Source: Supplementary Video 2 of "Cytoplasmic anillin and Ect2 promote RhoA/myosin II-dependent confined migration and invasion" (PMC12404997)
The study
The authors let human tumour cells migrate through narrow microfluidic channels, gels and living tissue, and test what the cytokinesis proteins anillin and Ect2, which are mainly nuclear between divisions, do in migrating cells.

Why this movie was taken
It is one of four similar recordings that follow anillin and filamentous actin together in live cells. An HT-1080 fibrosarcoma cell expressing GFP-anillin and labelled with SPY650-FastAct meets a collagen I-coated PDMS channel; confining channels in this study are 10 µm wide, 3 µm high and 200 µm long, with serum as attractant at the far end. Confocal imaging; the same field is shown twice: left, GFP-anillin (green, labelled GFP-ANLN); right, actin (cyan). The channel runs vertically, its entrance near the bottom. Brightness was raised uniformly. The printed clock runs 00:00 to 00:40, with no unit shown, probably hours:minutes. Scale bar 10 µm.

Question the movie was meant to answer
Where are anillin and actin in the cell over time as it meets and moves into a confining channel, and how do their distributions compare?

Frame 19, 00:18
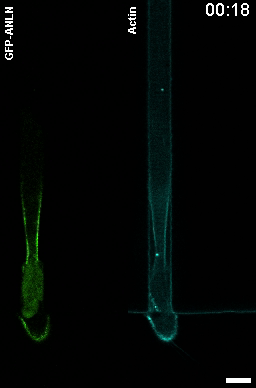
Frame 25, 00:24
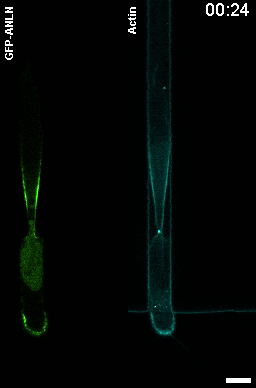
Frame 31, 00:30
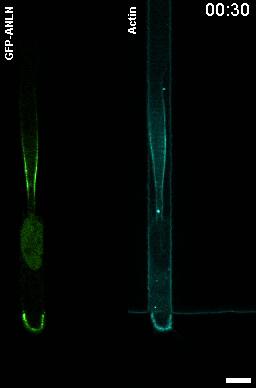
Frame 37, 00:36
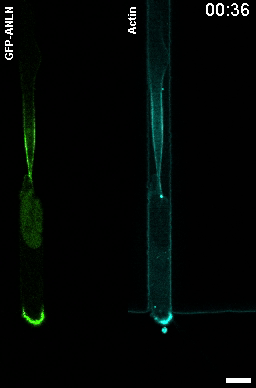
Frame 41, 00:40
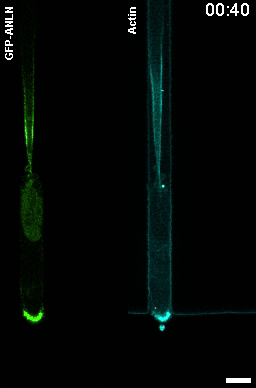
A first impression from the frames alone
The rear anillin jump coincides with loss of the trailing fibre and appearance of an actin-rich ball. Seen: a thin trailing actin fibre is visible up to about 00:30. By 00:34 an anillin-free actin ball appears close behind the pole, the rear retracts fastest, and the anillin arc brightens abruptly. The ball then follows the pole slightly, so it is probably tethered. Inference: a retraction fibre may have snapped or been reeled in, and the sudden loss of resistance or membrane recoil may have triggered cortical recruitment. The reverse order, a contraction pulse that broke the fibre, is as plausible.

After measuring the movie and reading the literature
Rear anillin jumps while a trailing fibre remains
In one cancer cell entering a narrow channel, anillin and actin at the rear suddenly strengthen together and an actin-rich ball without anillin appears behind it, but at least one faint trailing fibre can still be seen afterwards, so complete loss of the fibres did not come first.

When a migrating cell frees its rear, does release switch on contraction, or does contraction cause release? The first reader saw a hint of this in one cell: a trailing actin fibre disappearing, an actin ball appearing, and rear anillin jumping. This movie cannot test cause: it has one event, one image per 2 clock units, and no reporter for RhoA, myosin or membrane.

The jump is real. Anillin at the rear apex stays near 420-490 units over t=26-32, then more than doubles to 1106 at t=34 and keeps rising. Actin jumps in the same interval, and both cortical bands thicken. The channel-wall line and front anillin hardly change, so brightness gain or a simple focus shift is unlikely. Up to a third of arc pixels are saturated, so sizes are lower limits. Anillin was already creeping upwards before the step. The claim of fastest retraction is weak: 4 px against 3 px, and equal by a second measure.

The fibre part is not confirmed. Several fine fibres leave the right corner of the rear from early on and vary in brightness. At t=34 they are dim and only marginally above the null; at t=36 and 38 fibre signal is clearly there, and at t=40 it is not. The later line may be a neighbouring fibre, so loss of one particular fibre is not excluded. The ball arises elsewhere: haze grows under the left of the pole and the ball appears near the midline at t=34. It has no anillin above background. It moves up with the pole but also shifts sideways.

Other cells help little. In Video 1, the only measurable tail release, rear apex anillin falls rather than jumps. In Video 4 the rear separates from a neighbour and fine strands and its anillin spot looks compact, but my measurement failed. I saw no comparable ball in 3 other actin movies.

The likeliest reading, about 55%, is a pulse or compaction of the rear actomyosin cortex. Part of the brightening may come from the changing shape of the cap in one optical plane. The ball may be a shed body, a bleb or debris.

The authors plot what appears to be this cell: Extended Data Fig. 2k,m,o shows the late joint rise during rear retraction, with bright dots behind the edge. Passages found do not discuss fibre or ball. A link from rear membrane tension to Ect2 and RhoA is known, as is cortical remodelling after lost adhesion. What is left is one unexplained actin ball.

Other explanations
1. Fibre snap or reel-in triggers recruitment (first reader), about 10%. For: visible fibres are dimmest at the jump, and those at t=36-38 may be different ones. Against: fibres persist at the right corner whereas the ball arises under the left/centre; anillin was already rising; release of a much thicker tail in Video 1 (t=12-14) is followed by lower apex anillin, 117 -> 93 -> 70 by t=20 (early values may include nuclear light). An unseen fibre on the ball's side is not excluded.
2. Geometry: the rounded rear is cut obliquely by the optical section as it shrinks to the 3 um-high mouth, about 25%. For: both channels thicken together. Against: limb signal also rises, right 154 -> 207, though clipping weakens this. May combine with the leading reading.
3. Display clipping exaggerates the step: contributory. Against as full cause: the authors' intensity plot of what appears to be this cell also rises sharply late.
4. Ball is debris or a dye aggregate, or a bleb moving into the plane: about 30% for the ball alone. For: similar bright actin-channel specks lie in the channel before entry; GFP at background; haze before focus; sideways shifts. Against: it follows the pole upwards over three intervals.
5. Nuclear rupture supplies the anillin, about 10%. Against: segmented nuclear GFP 42.9 -> 42.9 at t=32-34. No NLS marker in this movie.

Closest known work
PMC12404997 (source, opened): nearest; the same joint rear rise in what appears to be the same cell, plotted. Fibre and ball not discussed in passages found; only the ball and its timing are left.
PMC6863396 (opened, passages): low rear membrane tension forms caveolae, which recruit Ect2, activate RhoA, organise F-actin and drive rapid rear retraction. Same link of tension to rear cortex; different cells, no anillin in the passages, few retraction fibres, cell-derived matrix.
PMC10165398 (opened, passages): partial loss of adhesion triggers ROCK-dependent cortical remodelling without Ect2, leaving retraction fibres. Same idea as the first reader's trigger; enzymatic detachment, no anillin in the passages.
PMC11473597 and PMC5674152 (abstracts only): migrasomes grow on retraction fibres and detach; the ball here is not on a visible fibre.
PMC4598863 (abstract only): resilient rear actin cortex under 2D confinement in Dictyostelium.

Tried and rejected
First fibre ray-search locked on to the PDMS line at late times and a mirrored search was also contaminated by the wall line, so its reach values are only supporting; replaced by a strip below the cell with a shifted null. Automatic tracking of the rear vertex in Video 4 jumped between objects and its numbers were discarded; only the images are used. Whole-area anillin below the mouth in Video 1 was contaminated by the saturated nucleus; replaced by the outermost 3 px per column, which may still include nuclear light at early times. Ball separation by connected components failed at t=34. The claim that the haze is actin-only from t=28 was dropped: GFP was also slightly raised at t=28.

